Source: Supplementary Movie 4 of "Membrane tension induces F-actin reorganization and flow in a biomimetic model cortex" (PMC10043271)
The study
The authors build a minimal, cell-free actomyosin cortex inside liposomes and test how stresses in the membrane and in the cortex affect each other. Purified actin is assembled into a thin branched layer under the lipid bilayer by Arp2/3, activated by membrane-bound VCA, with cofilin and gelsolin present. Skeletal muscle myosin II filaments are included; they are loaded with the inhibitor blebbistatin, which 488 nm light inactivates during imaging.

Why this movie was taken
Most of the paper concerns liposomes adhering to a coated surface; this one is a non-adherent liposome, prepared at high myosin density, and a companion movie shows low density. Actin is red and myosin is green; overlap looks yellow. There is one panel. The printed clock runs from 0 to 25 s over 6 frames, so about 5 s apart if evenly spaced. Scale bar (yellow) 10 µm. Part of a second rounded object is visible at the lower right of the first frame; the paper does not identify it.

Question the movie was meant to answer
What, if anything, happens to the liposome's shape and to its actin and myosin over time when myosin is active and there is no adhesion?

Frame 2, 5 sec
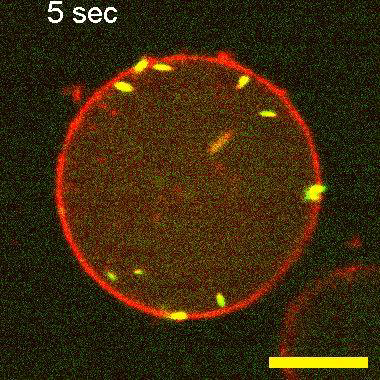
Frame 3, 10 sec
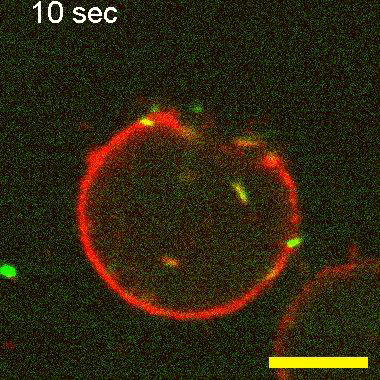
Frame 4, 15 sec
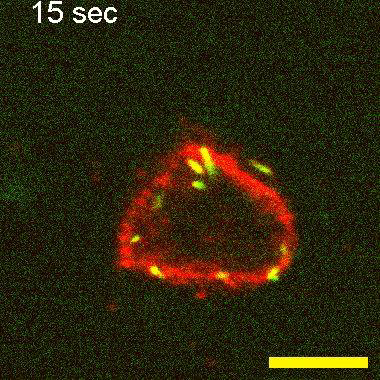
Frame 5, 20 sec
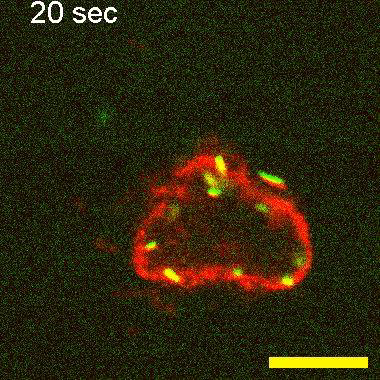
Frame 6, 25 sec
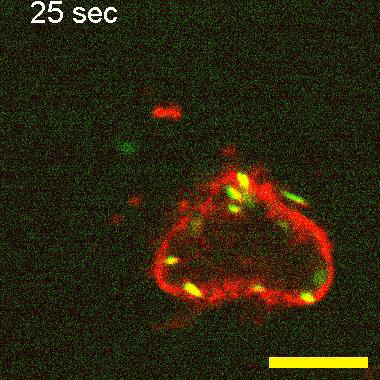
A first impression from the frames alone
Most of the membrane area is unaccounted for after collapse, and faint actin outside the shell may mark where some of it went. Frames: the actin outline falls from about 27 µm across to about 18 by 14 µm. If both shapes are roughly rounded in 3D, the smooth area of the shell drops by more than half. Established: a bilayer stretches or compresses by only a few percent, so that lipid must be folded, pulled into tubes, shed as vesicles, or left as a slack bag outside the actin. Frames: dim actin wisps lie outside the remnant, above the top corner at 15-25 s and below the left base at 20-25 s. Both keep roughly the same place relative to nearby shell clusters while the remnant drifts, so they look attached. Inference: these may be actin-coated membrane folds or remnants from which the cortex has peeled. The shell would then be shrinking inside or away from its membrane, and the actin outline would not report liposome size.

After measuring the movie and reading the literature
Burst liposome's actin shell shrinks, leaving shreds
In one movie, a cell-sized bubble with a contractile actin lining bursts and empties within about five seconds and its lining shrinks to roughly a third of its estimated surface; faint bits of actin end up outside, but no lipid was imaged, so where the membrane went is untested.

What cannot be tested comes first: no lipid or DIC image exists for this liposome, so the fate of its membrane is unknown.

What is seen, in one liposome. The actin shell becomes much smaller: section area 619 to about 202 µm², a sphere-equivalent surface about threefold lower. Exterior actin is real: the apex tuft and the wisp below the left base are far above blank-box variation. Of the two named wisps, only the apex tuft persists from 15 to 25 s, and it too shifts or reshapes in the last step. The base wisp is absent at 15 s and changes shape between 20 and 25 s. Other blobs drift or vanish, and a few were outside before the collapse.

What the finding missed is the rupture. Between 5 and 10 s the ring opens over about 36 degrees at the top, and diffuse actin and myosin inside fall by roughly 72% and 84%. The neighbour is stable to 10 s; it then leaves the field. Myosin rods are as sharp at 15-25 s as at the start, although red edges are softer. One low-myosin liposome, Movie 3, shrinks over minutes while keeping its lumenal actin.

The argument that a bilayer cannot compress away its area is established physics. But a burst liposome is not a closed bag, so a slack intact outer membrane is unlikely (about 5%). Torn cortex, lipid tubes or folds, and free debris remain. A modest excess of exterior actin beside the pore at 10 s (7.5 against a blank s.d. of 1.5) favours torn cortex at the lips, but no fragment is tracked to the later tuft. My 60% for shreds and debris is inference, and overlaps with about 35% that some carry folded or tubulated membrane. Two results speak against simple compaction with all actin kept: rim actin rises only about 5% by 10 s, and shell signal per length rises far less than area falls. Saturation prevents a mass balance. An exterior-signal comparison with Movie 3 did not separate the two.

The source paper prints this sequence in Supplementary Fig. 5A and says these liposomes ruptured and contracted; four of five end points in panel B show exterior fuzz. I found no discussion of the wisps. It measures lipid leakage only in bare adherent liposomes. Charged vesicles that burst into tubes and buds are known (PMC8188222), as is cortex detachment (PMC12139798).

So the shrinkage and exterior actin hold, the event is already in the source paper, and the membrane-accounting idea is an untested remark. After 10 s the actin outline should not be read as the size of a sealed liposome.

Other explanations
1. Intact membrane bag left outside while the cortex peels inward (strong form of the finding): about 5%. For: attached exterior actin. Against: lumenal signals escape by 10 s, the ring is broken, no continuous outer contour in actin. A bare bag without actin would be invisible here, so absence of a contour is weak evidence.
2. Ruptured membrane turned into tubes, folds or fragments carrying some actin (weak form): about 35%, overlapping with torn cortex. For: charged giant vesicles burst into tubes and buds from the pore rim; fuzz recurs in 4 of 5 stills of Fig. 5B. Against: no lipid signal; different lipids and trigger.
3. Free actin debris: likely for separate blobs (about 80%), possible for the base wisp (about 35%). For: isolated blobs already outside at 0-5 s; poor base-wisp correlation. Against for the apex tuft: it stays near its place in the shell frame for 10 s.
4. Out-of-plane cortex entering the section as the remnant moves or tumbles: about 20% for the base wisp; not testable in one plane.
5. Focus or bleaching artefact for the shrinkage: under 3%. Neighbour stable to 10 s and green sharpness recovers at 15-25 s, but red edges are softer after 5 s.

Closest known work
Nearest: PMC10043271 (source; opened), same event reported as rupture and contraction, exterior fuzz drawn but not discussed. Left as new: only the untested suggestion that exterior actin marks leftover membrane.
PMC8188222 (opened, passages): charged giant vesicles burst from a pore, release content and turn membrane into buds and tubes, sometimes resealing to a smaller vesicle with tubules at the pore site; no cortex, and electric or detergent poration.
PMC6301914 (opened, passages): active cytoskeletal vesicles with membrane area pinned to the cortex; contractile tension ruptures them under adhesion; not a free collapse.
PMC12139798 (opened, passages): cortex detachment versus cortex rupture in actomyosin liposomes; yields blebs, not a burst remnant.
PMC11236970 (opened, passages): light-activated myosin in liposomes; excess membrane allows deformation; no collapse in passages read.
Two guessed ids (PMC4846454, PMC3799374) could not be opened. My recollection that earlier work (Carvalho/Sykes) described crushing or peeling is an untested lead.

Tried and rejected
A check took myosin as part of the scale bar; sizes replaced by a check. Hull-based exterior blobs at 10 s include the neighbour and part of the broken shell; discarded, and replaced by a sector test. A ring-fraction measure of exterior signal gave similar or higher values in low-myosin Movie 3 (0.008-0.034) than in most Movie 4 frames (0.0001-0.035), so it does not show that exterior actin is specific to the collapse; rim haze and wisps merging into the hull confound it.
Measurement against simple compaction: at 10 s rim actin away from the pore rose only from 209 to 219, whereas conserved actin on a shell shrunk from R 13.1 to 10.5 µm would need about 1.6x; over the whole event shell signal per perimeter rose only from about 1,865 to 2,226-2,415 while area fell about 3x. This hints at loss of cortex, or of visible signal. With 7-9% of shell pixels saturated and one plane, no mass balance is claimed.

